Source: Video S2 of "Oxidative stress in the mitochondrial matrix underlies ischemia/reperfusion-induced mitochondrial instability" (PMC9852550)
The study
The authors grow confluent monolayers of neonatal rat ventricular myocytes (heart muscle cells), make the centre ischemic by laying a 15 mm glass coverslip on it for 1 h, then lift it off to mimic reperfusion. They use fluorescent probes to study mitochondrial inner membrane potential, glutathione redox state and calcium.

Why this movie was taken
It is part of the basic description of mitochondria during reperfusion; no drug treatment is stated for it. Cells are loaded with the dye TMRM (shown in orange), which collects in mitochondria according to their membrane potential; for confocal imaging it is used at 50 nM, where a brighter mitochondrial signal means more polarised and a dimmer one more depolarised. Single panel: a 150 x 150 µm area in the centre of the monolayer, one image every 30 s for about 1 h. The printed clock counts seconds of reperfusion, from 0 to 3570. The protocol uses Tyrode's solution at 37 °C and 1 Hz electrical pacing.

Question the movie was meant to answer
How does the mitochondrial TMRM signal behave over the first hour of reperfusion, and is its behaviour alike or different within and between cells?

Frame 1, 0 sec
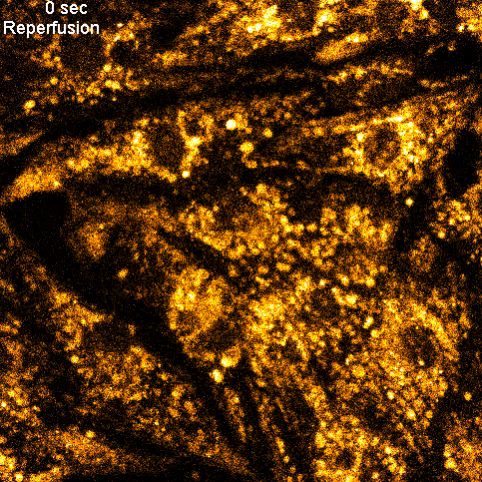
These neonatal ventricular myocytes form a contractile sheet powered by mitochondria. The respiratory chain pumps protons out across the inner membrane, and the resulting potential drives ATP synthase and draws the cationic dye TMRM into the matrix. Under the coverslip, oxygen and substrate run short and waste accumulates; in ischemic myocytes generally, respiration stalls and ATP synthase can run backward, spending glycolytic ATP to hold up some potential. Lifting the glass restores oxygen, substrate and washout, but in other work it also brings bursts of reactive oxygen species and calcium load that can open inner-membrane channels or the permeability transition pore. The experiment asks whether mitochondria then repolarise stably, collapse or oscillate, and whether they do so together.

At the start of reperfusion, many mitochondria hold TMRM and so keep at least some potential. They crowd around unlabelled nuclei and, in one cell, lie in rows probably set by the myofibrils. Signal is uneven: some cells and perinuclear clusters are bright, while neighbouring areas are dim, through either weaker polarisation or fewer mitochondria in the optical section. Many mitochondria in the central cells are separate, rounded grains, perhaps fragmented or swollen by ischemia, although without a pre-ischemic frame neither shape change nor lost potential can be measured.

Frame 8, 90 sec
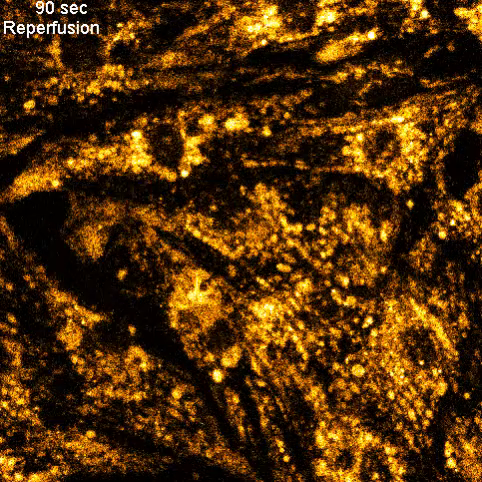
Over the first 90 s of reperfusion, most mitochondria keep their inner membrane potential: TMRM stays in the same perinuclear clusters and rows, and no cell loses its signal or flashes as a unit. Respiration supplied by the returning oxygen probably helps sustain this, though the dye alone cannot distinguish it from ATP synthase running in reverse.

One small group is already unstable. In the upper cells, a compact mitochondrial clump that is bright at 0 s has lost its dye by 30 s, partly regains it at 60 s and is dark again at 90 s, while the mitochondria around the adjacent nucleus stay loaded. Brief depolarisation through channel or pore opening would do this, although movement through the optical section is not yet excluded.

In the first 30 s the diffuse signal over nuclei falls, by up to about a third, and the central cell's grains also dim by roughly an eighth, without recovering by 90 s. Stronger uptake would brighten the grains, so dye washout or a small focal shift fits better. The sheet as a whole therefore shows neither clear repolarisation nor collapse.

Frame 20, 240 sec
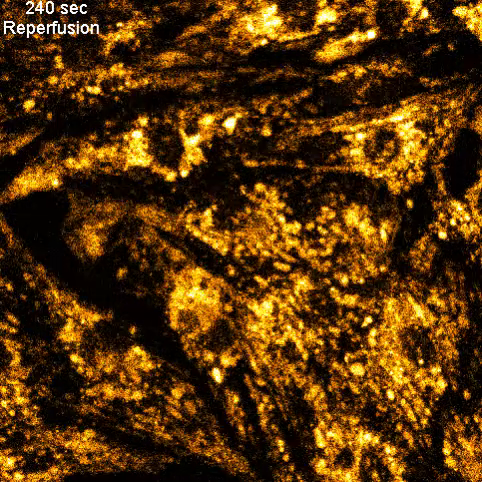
The mitochondrial network gains potential modestly between 90 and 240 s: the central cell's mitochondria brighten by roughly a fifth in the middle of the cell and the gaps between them stay dark. The change is gradual and favours recovering proton pumping over simple dye washout, which would not brighten the grains. Those mitochondria also line up into a clearer parallel row, without visible fusion into longer ones.

Against this recovery, single mitochondria begin to switch abruptly. The clump in the upper cells lights up again at 150 s in the place it occupied before, and is dark by 180 s. A mitochondrial group in the upper-left cell goes dark at 150 s and partly recovers at 180 s, and one near the lower margin beyond the right-hand cell is off at 120 s, on at 150 s, off at 180 s and on at 210 s. Return to the same place while neighbours hold their dye fits reversible depolarisation, probably through brief inner-membrane channel or pore opening, better than drift. Each event stays local, and no cell loses its signal as a unit.

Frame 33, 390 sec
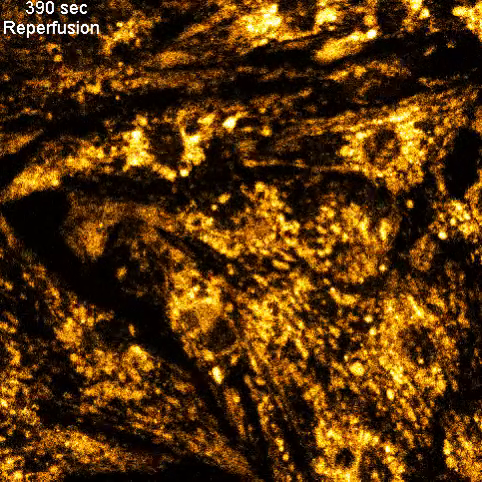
Most mitochondria reach a plateau by six and a half minutes, since the central cell's grains and the perinuclear clusters keep the TMRM signal they had gained by four. Proton pumping and proton leak or use are probably near balance across whole cells, although stable dye cannot show whether ATP synthesis has recovered.

Within that balance, individual mitochondria lose their dye independently. In the upper-left cell one group goes dark at 270 s and stays so, leaving a dark hole among loaded neighbours. A neighbour of the brightest clump in the upper cells is dark from 240 s, part of the rounded cell's lower rim from 330 s, and a group near the left edge at 300 s, recovering by 330 s and lost again by 390 s. The dark gaps that open in the rounded cell's bright cluster include mitochondria that go dark at 300 s. Such separate, abrupt losses suggest local depolarisation, with movement possible at any one site.

The reverse occurs beside the central cell's dark compartment, probably its nucleus, where a very bright clump appears at 360 s. A clump about 8 µm away fades at 390 s, so organelles may have moved. No cell-wide collapse appears.

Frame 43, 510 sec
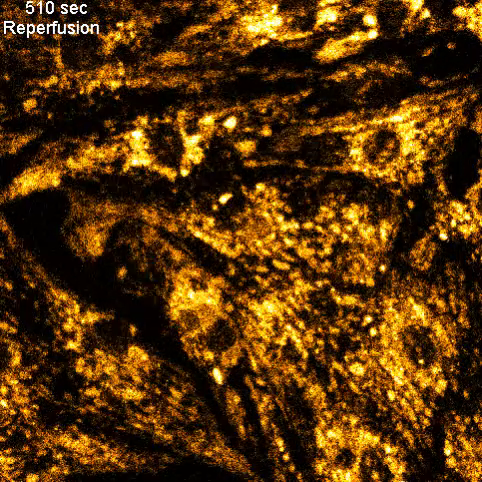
The mitochondria of most cells keep their inner membrane potential through eight and a half minutes, with central-cell grains and perinuclear clusters still loaded and the short parallel mitochondria separate. At the level of the whole cell, proton pumping still matches leak and use.

Flickering among single mitochondria is now widespread and more frequent than in the first minutes. The clump in the upper cells that had switched earlier is dark at 420 and 450 s and bright again by 510 s, once more in the same place. A group near the left edge, dark since 390 s, recovers by 510 s. On the rounded cell's rim one group brightens from 450 s while its neighbour has only just recovered from a loss, and in the cell at the upper-left corner of the sheet several mitochondria switch at different times.

A focal or cell-shape change would move neighbours together, whereas these go in opposite directions, so local loss and recovery of potential is the better reading for most. Nothing spreads from one mitochondrion to the next, which suggests they are electrically separate here.

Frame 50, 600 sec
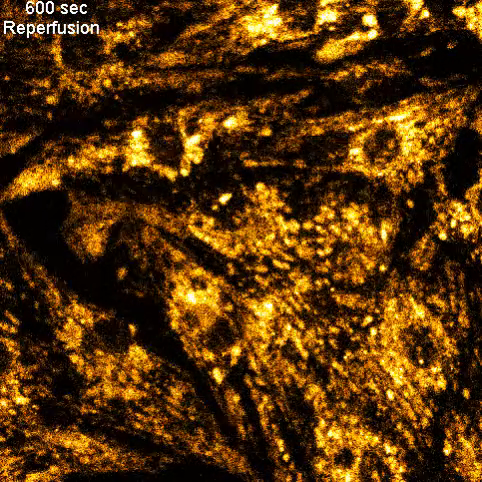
The mitochondria still hold their inner membrane potential at ten minutes in every cell taken as a whole, and the plateau persists. The central cell's parallel row and the perinuclear mitochondria of the upper-right cell keep their TMRM signal, so proton pumping still balances leak and use across most of the sheet.

Single mitochondria continue to switch. In the upper cells, the repeatedly flickering clump stays bright to 570 s and is dark at 600 s, just as a neighbouring group that had been dark since 240 s regains its dye. Between the central and right-hand cells, a large clump that had been bright since the start loses its signal abruptly at 570 s and leaves a dark gap. Part of the rounded cell's lower rim is dark from 540 s, while the group near the left edge that recovered at 510 s stays bright.

Loss at one site and gain at the next in the same 30 s is hard to explain by focus. It fits independent openings and closings of inner-membrane channels or pores in separate mitochondria, with no coordinated collapse of any cell.

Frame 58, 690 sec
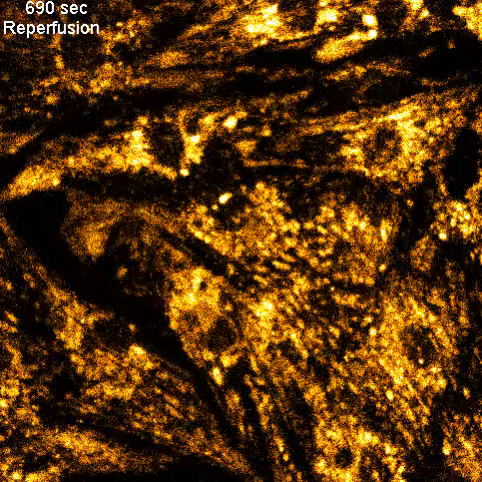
The mitochondria still hold their inner membrane potential at eleven and a half minutes when each cell is taken as a whole, and the central cell's short parallel mitochondria keep their TMRM signal and separate outlines. Proton pumping still offsets leak and use, with no visible refusion.

Local flickering is now as busy as at any point so far. In the upper cells, the clump that was dark at 600 s returns through 660 and 690 s in its old place, while its neighbour is dark from 630 s. The clump between the central and right-hand cells remains dark or dim until it begins to recover at 690 s. Near the nucleus of the bottom cell, a group loses its dye at 630 s and has regained it by 660 s, and part of the rounded cell's rim recovers from 630 s.

The upper clump has now lost and regained its dye several times in one place, so this is repeated, irregular oscillation of single mitochondria or small groups, probably in membrane potential. It is not synchronised, and no cell has departed from its neighbours as a unit.

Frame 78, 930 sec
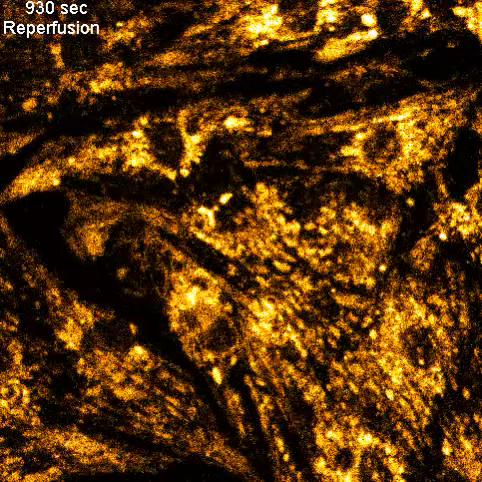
Most mitochondria still hold their inner membrane potential at fifteen and a half minutes, since the central cell's parallel grains and the perinuclear clusters keep their TMRM signal. Proton pumping still balances leak and use in most cells, but not in every mitochondrion.

The clump between the central and right-hand cells recovers at 720 s, is dark at 750 s, bright at 810 s and dark again at 840 s, leaving a hole of its own outline each time. Near the bottom nucleus, a group is dark at 840 and 870 s and back by 900 s. The flickering clump in the upper cells stays bright to 870 s and is lost by 900 s. Repeated loss and return in place, out of step between sites, fits brief channel or pore opening in individual mitochondria.

At the upper-left edge of the central cell, a branched cluster brightens irregularly and stays bright from about 840 s, beside a very bright clump that hardly changes. A thin strip above the upper cells behaves differently: its mitochondrial rows have faded smoothly since 240 s, to about 60% of their signal, through sustained depolarisation or by leaving the section.

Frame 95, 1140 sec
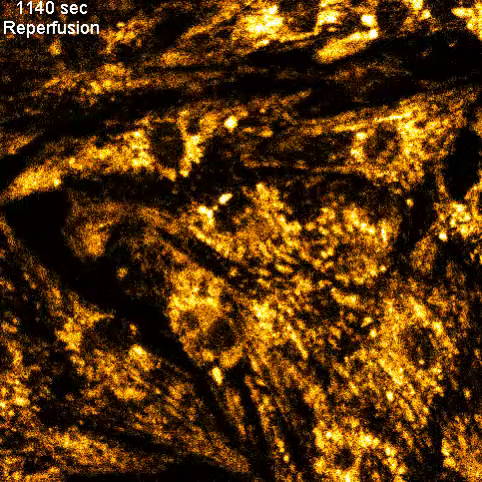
Most mitochondria still hold their inner membrane potential at nineteen minutes. The central cell's short parallel grains keep their TMRM signal and remain separate, so proton pumping still offsets leak and use, without visible refusion.

Flickering continues across cells. Just below the rounded cell, a compact, very bright mitochondrion or tight clump that had been nearly steady since 0 s loses its dye at 990 s, largely regains it at 1020 s and is fully bright by about 1100 s. Between the central and right-hand cells, the clump that has switched repeatedly is bright from 960 to 1110 s and dark at 1140 s. Near the bottom nucleus, another group is off only at 990 s, and in the upper-left cell one is off at 1080 and 1110 s. In the upper cells, the long-flickering clump shows only a brief return at 990 s.

Because the losses last from a single image to minutes, and neighbours do not follow, they fit independent reversible depolarisations rather than cell movement. The bright cluster at the central cell's upper-left edge holds its signal. The thin strip above the upper cells goes on fading, and no loss spreads through a cell.

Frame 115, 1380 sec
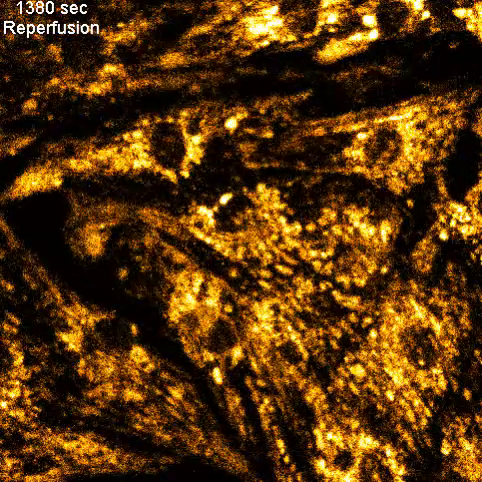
Most mitochondria still hold their inner membrane potential at 23 minutes. The central cell's short parallel grains and the perinuclear clusters keep their TMRM signal and separate outlines, so proton pumping continues to offset leak and use, with no visible refusion.

Between the central and right-hand cells, the clump that went dark at 1140 s begins to refill at 1200 s, is bright by 1230 s and stays so through 1380 s. It returns to the same place and outline, so this is most simply the same organelles losing and regaining potential. In the rounded cell, part of the lower rim is off at 1230 and again at 1380 s, and dark gaps come and go as single mitochondria in its bright cluster switch, while the dark compartments barely change. The compact clump below that cell dims slightly at 1290 s and recovers. In the upper cells, the flickering clump is dark for most of the interval and starts to return from 1350 s.

Other mitochondria flicker in the cells along the left side of the sheet. The thin strip above the upper cells has faded to about 40% of its 240 s signal. No loss spreads through any cell.

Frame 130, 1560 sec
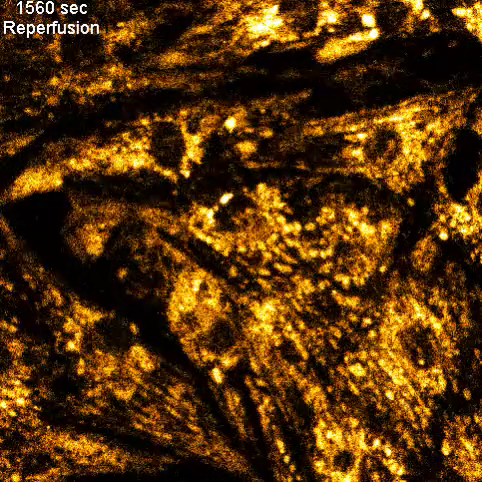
Most mitochondria still hold their inner membrane potential at 26 minutes, with no cell losing its TMRM signal as a unit, so proton pumping continues to offset leak and use. The central cell's short parallel mitochondria remain bright and separate. The smooth, dimmer patch beside its dark compartment keeps nearly the same signal, so the mitochondria there show no new loss of potential.

In the upper cells, the clump that had been dark for most of the past eight minutes regains its dye over about two minutes from 1350 s and then holds it, a slower recovery than its earlier jumps. Its neighbour, meanwhile, is dark to 1440 s and again at 1500 and 1530 s. On the rounded cell's lower rim, one group is off at 1440 and 1470 s, on at 1500 s and off at 1530 s, and near the bottom nucleus a group is off only at 1500 s.

These opposite changes within a few micrometres again point to separate mitochondria depolarising and repolarising, rather than to cell-shape or focal change. The clump between the central and right-hand cells stays bright throughout.

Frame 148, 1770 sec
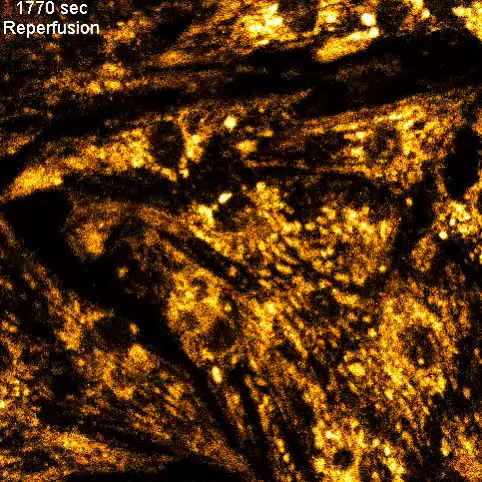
Most mitochondria still hold their inner membrane potential at 29.5 minutes, and the central cell's short parallel grains keep their TMRM signal and stay separate. Average signal across the sheet slips by about 4% over the interval. A slight general depolarisation, dye loss or bleaching could each explain this.

Flickering persists at the level of single mitochondria. The clump between the central and right-hand cells dims by more than half at 1650 s and has recovered by 1680 s. Near the bottom nucleus, a group is off only at 1680 s, and in the upper-left cell one is off at 1590 and 1740 s. In the rounded cell, members of the bright cluster drop out at 1650 and 1740 s as the cluster dims, and the rim goes dark at 1770 s. In the lower-left cells, many small mitochondria switch at different times, which makes their perinuclear clusters look sharper or smoother from one image to the next.

The upper cells' two bright clumps stay loaded through this interval. Each loss remains confined, so there is irregular local oscillation without a cell-wide collapse.

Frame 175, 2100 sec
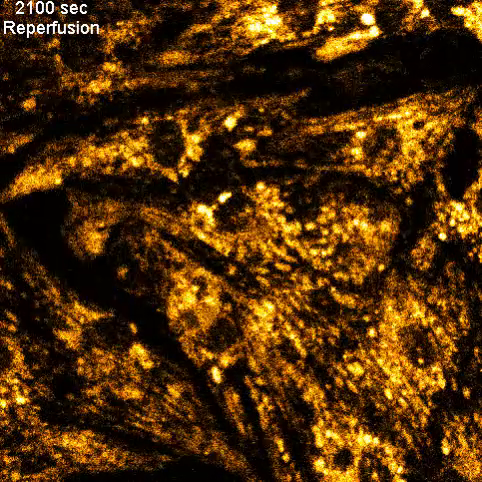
Most mitochondria still hold their inner membrane potential at 35 minutes, so proton pumping continues to offset leak and use. The central cell's parallel grains stay separate and keep their TMRM signal. Its dark compartment, rimmed by bright mitochondria and probably a nucleus, is essentially unchanged.

In the rounded cell, the lower rim is dark at 1770 s, bright at 1800 and 1830 s, dark from 1890 to 2010 s and bright again from 2040 s, while the adjacent dark compartment and neighbouring organelles stay as they were. Such reversals at one place fit swings of local potential better than cell movement. A mitochondrial group in its bright cluster is dark from 1860 s. Near the bottom nucleus, another is off at 1830 and again at 1980 s, and in the upper-left cell one is off at 1800, 1920 and 2100 s. The clump between the central and right-hand cells dips only partly, at 1950 s.

Cells now differ in one clear respect. In the thin strip above the upper cells the mitochondrial rows have nearly vanished after a smooth decline, without flickering, through sustained depolarisation or departure from the section. No local loss spreads through any other cell.

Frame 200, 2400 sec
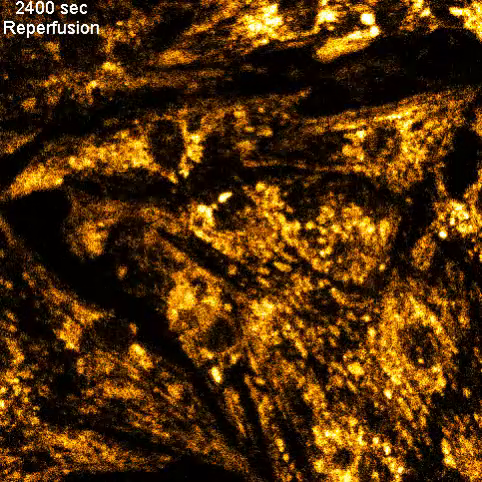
Most mitochondria still hold their inner membrane potential at 40 minutes, so proton pumping continues to offset leak and use. Central-cell grains remain separate and TMRM-loaded, and the clump between the central and right-hand cells persists.

The clearest change is in the upper cells. A compact mitochondrial clump that had held its dye for about 12 minutes loses it abruptly at 2130 s and stays dark to 2370 s. At 2400 s it returns, in the same place, in the very image in which its much brighter neighbour goes dark for the first time. Opposite switches a few micrometres apart, with the adjacent nucleus and its mitochondria unchanged, argue against a focal shift. They fit depolarisation of one group and repolarisation of the other, through closing and opening of channels or pores, although one organelle shifting in depth is not excluded.

The rounded cell's lower rim is bright until it goes dark at 2400 s, and a group near the left edge is off at 2280 s and from 2340 s. Flickering across the sheet is less frequent than at 10 to 15 minutes, nothing spreads, and no cell has collapsed as a unit.

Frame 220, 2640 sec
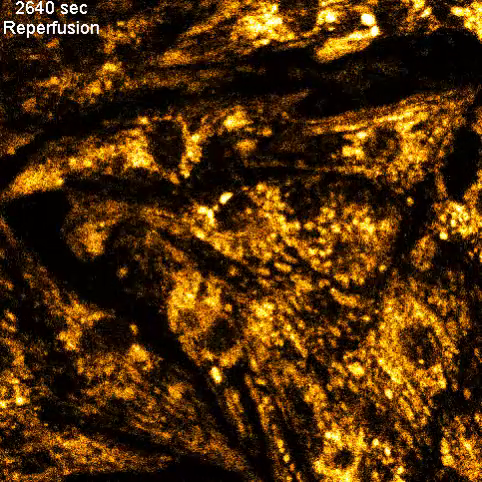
Most mitochondria still hold their inner membrane potential at 44 minutes: the central cell's grains and the perinuclear clusters keep their TMRM, so proton pumping continues to offset leak and use without a cell-wide collapse.

In the upper cells, the brightest clump, dark at 2400 s, recovers most of its dye by 2460 s and then holds it. The clump below it is bright at 2430 s, goes dark at 2460 s, and refills between 2550 and 2610 s in its usual place. Together with its many earlier cycles, this is repeated, irregular oscillation of the same small group, most simply in membrane potential. Between the central and right-hand cells, the long-lived clump is dark only at 2520 s and leaves a hole among loaded neighbours before it returns at 2550 s. Near the bottom nucleus, a group goes dark at 2610 s and is still dark at 2640 s.

The nearby nuclei stay steady and the sites switch at different times, so whole-field focal shift is a poor explanation. The mitochondria seem to open and close channels or pores independently, without recruiting their neighbours.

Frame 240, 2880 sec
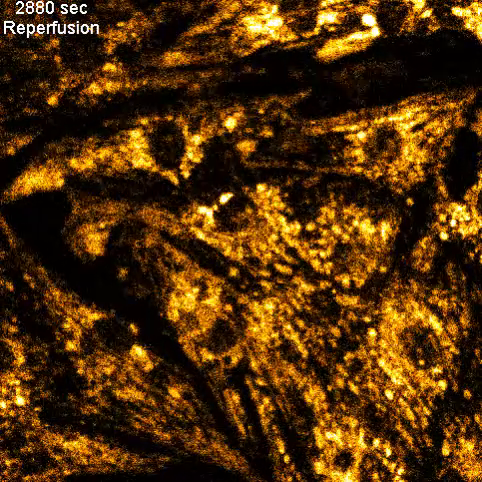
Most mitochondria still hold their inner membrane potential at 48 minutes: central-cell grains and perinuclear clusters keep their TMRM, so proton pumping still offsets leak and use in most of the sheet.

Flickering continues at known sites and some new ones. Between the central and right-hand cells, the clump dims at 2700 s, is bright by 2730 s, and goes dark from 2820 to 2880 s, leaving a round hole with loaded mitochondria on all sides. An empty outline of this kind fits loss of potential in place better than dispersal. Near the bottom nucleus, a group is off at 2700 and 2730 s, on at 2760 s and off at 2790 s. Just below the rounded cell, the compact, very bright mitochondrion or clump dims slightly around 2700 s, recovers, and then loses most of its dye by 2880 s, its first deep loss since 990 s.

The two bright clumps in the upper cells stay loaded while a smaller neighbour is off at 2730 and 2760 s. The losses suit brief inner-membrane channel or pore opening, and none of them spreads.

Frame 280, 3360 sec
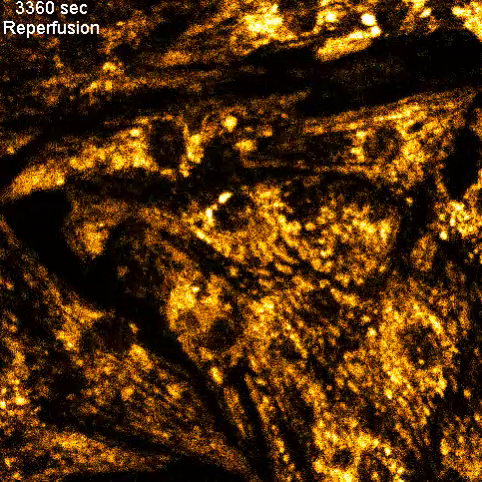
Most mitochondria still hold their inner membrane potential at 56 minutes, while single mitochondria go on losing and regaining it. The compact mitochondrion or clump just below the rounded cell is dim at 2880 s and again at 3000, 3120 and 3240 s, recovering most of its dye between these losses and shrinking in depth only at 3120 s. Four losses 120 s apart at one spot, with the adjacent rows of mitochondria loaded throughout, look like a short run of near-regular oscillation. Reversible depolarisation through channel or pore opening is the likely cause, although images 30 s apart could disguise a faster rhythm.

Between the central and right-hand cells, the clump recovers at 2910 s, is bright to 3210 s, falls sharply by 3270 s and has partly refilled by 3300 s. Near the bottom nucleus, a group is off at 3030, 3090 and 3330 s, and a group near the left edge is dark from 3180 to 3270 s. The two bright clumps in the upper cells stay loaded.

Across the sheet such switches are fewer than at 10 to 15 minutes, and neither the flickering nor any loss spreads through a cell.

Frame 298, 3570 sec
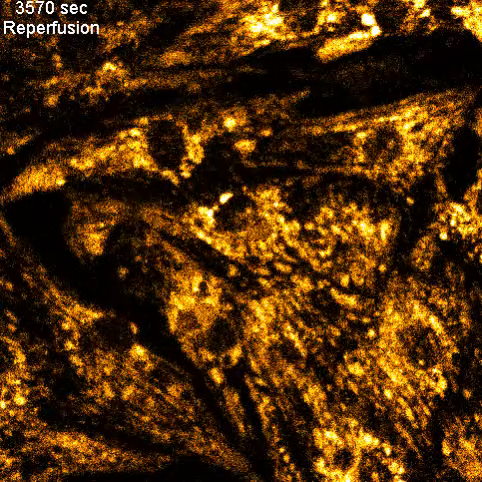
Most mitochondria end the first hour of reperfusion holding their inner membrane potential, with central-cell grains separate and perinuclear clusters loaded with TMRM. Single mitochondria still flicker, though less often than before. The clump below the rounded cell is bright until it loses its dye at 3510 s and has regained most of it by 3540 s, so its losses persist but no longer at regular intervals. In the upper-left cell, a group goes dark at 3510 and 3540 s and starts to return at 3570 s. The two bright clumps in the upper cells stay steady, while a small neighbour is dark until about 3510 s and then recovers.

Over the hour, this field combines stable cell averages with widespread, unsynchronised flickering of individual mitochondria, more in some cells than others, and a smooth sustained loss in the thin strip above the upper cells. Probably pumping refills each mitochondrion after a channel or pore closes, and the neighbours' own polarisation keeps losses from spreading. Stable TMRM does not prove that ATP synthesis recovered, and events shorter than 30 s could be missed.

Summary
These heart muscle cells rely on the proton gradient across the inner membrane of their mitochondria, which drives ATP synthesis and retains TMRM. At 0 s of reperfusion many mitochondria already hold dye, so they kept or quickly regained some potential. Haze over nuclei and cytoplasm falls in the first 30 s, then mitochondria brighten modestly to about 240 s, and most cells stay near a plateau for the hour, ending at about 80 to 100% of it. Beneath that stable average, single mitochondria and small clumps repeatedly lose and regain TMRM in abrupt steps. At least 99 of 246 high-contrast sites each show three or more abrupt losses and three or more recoveries. Typical dark periods last 30 to 150 s. Switching is rare in the first 90 s, most frequent at about 7 to 15 min and roughly half as frequent by 40 min. Mitochondrial rows in a thin strip above the upper cells instead fade smoothly from 240 s to about a quarter of their signal by 2100 s. Stable dye does not prove that ATP synthesis recovered.

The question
Mitochondrial potential is stable on average but unstable organelle by organelle. Neighbouring mitochondria differ: one clump goes dark at 2400 s as the next returns, and sites only 3 to 6 µm apart switch without correlation. Each returns to within about 0.2 µm of its place, in a field that drifts less than 0.3 µm, and a loss slightly brightens the surroundings out to about 10 µm, as if they take up the released dye. These features favour reversible depolarisation over movement. Cells also differ: abrupt switches per mitochondria-filled area are several times more frequent in the upper-left corner cell than in the right-hand cell, though crowding and saturation affect detection. No synchronous oscillation or collapse of a cell appears. The movie does not identify the channel. Illuminating TMRM can itself cause such flickering in other muscle cells (PMC4244163), and there is no non-ischemic control here, so reperfusion is not proven as the cause. One plane, 30 s sampling and no pre-ischemic baseline also leave brief events and full recovery unmeasured.

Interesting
First, the clump below the rounded cell is almost steady for 45 min except for a deep loss at 990 s, then dims at 2880, 3000, 3120 and 3240 s and once more at 3510 s. A 120 s rhythm might reflect a local cycle of oxidant build-up and clearance; confidence is low with four losses. Imaging several planes each second with a potential-independent matrix marker would exclude aliasing and movement.

Second, flickering does not recruit neighbours, so these mitochondria behave as electrically separate; confidence is moderate to high. In other work, whole-cell oscillation starts once oxidants pass a threshold in 60 to 70% of the network, and it is abolished by TSPO ligands, whereas cyclosporin A does not stop laser-flash-induced oscillations (PMC4397036). Comparing 4'-chlorodiazepam with cyclosporin A, at several light doses and in non-ischemic sheets, would separate an anion channel, the pore and light.

Third, central-cell mitochondria line up into a clearer parallel row by 390 to 510 s, without becoming measurably slimmer or fusing. Renewed contraction or myofibril alignment is a guess; confidence is low. Blebbistatin would test it.

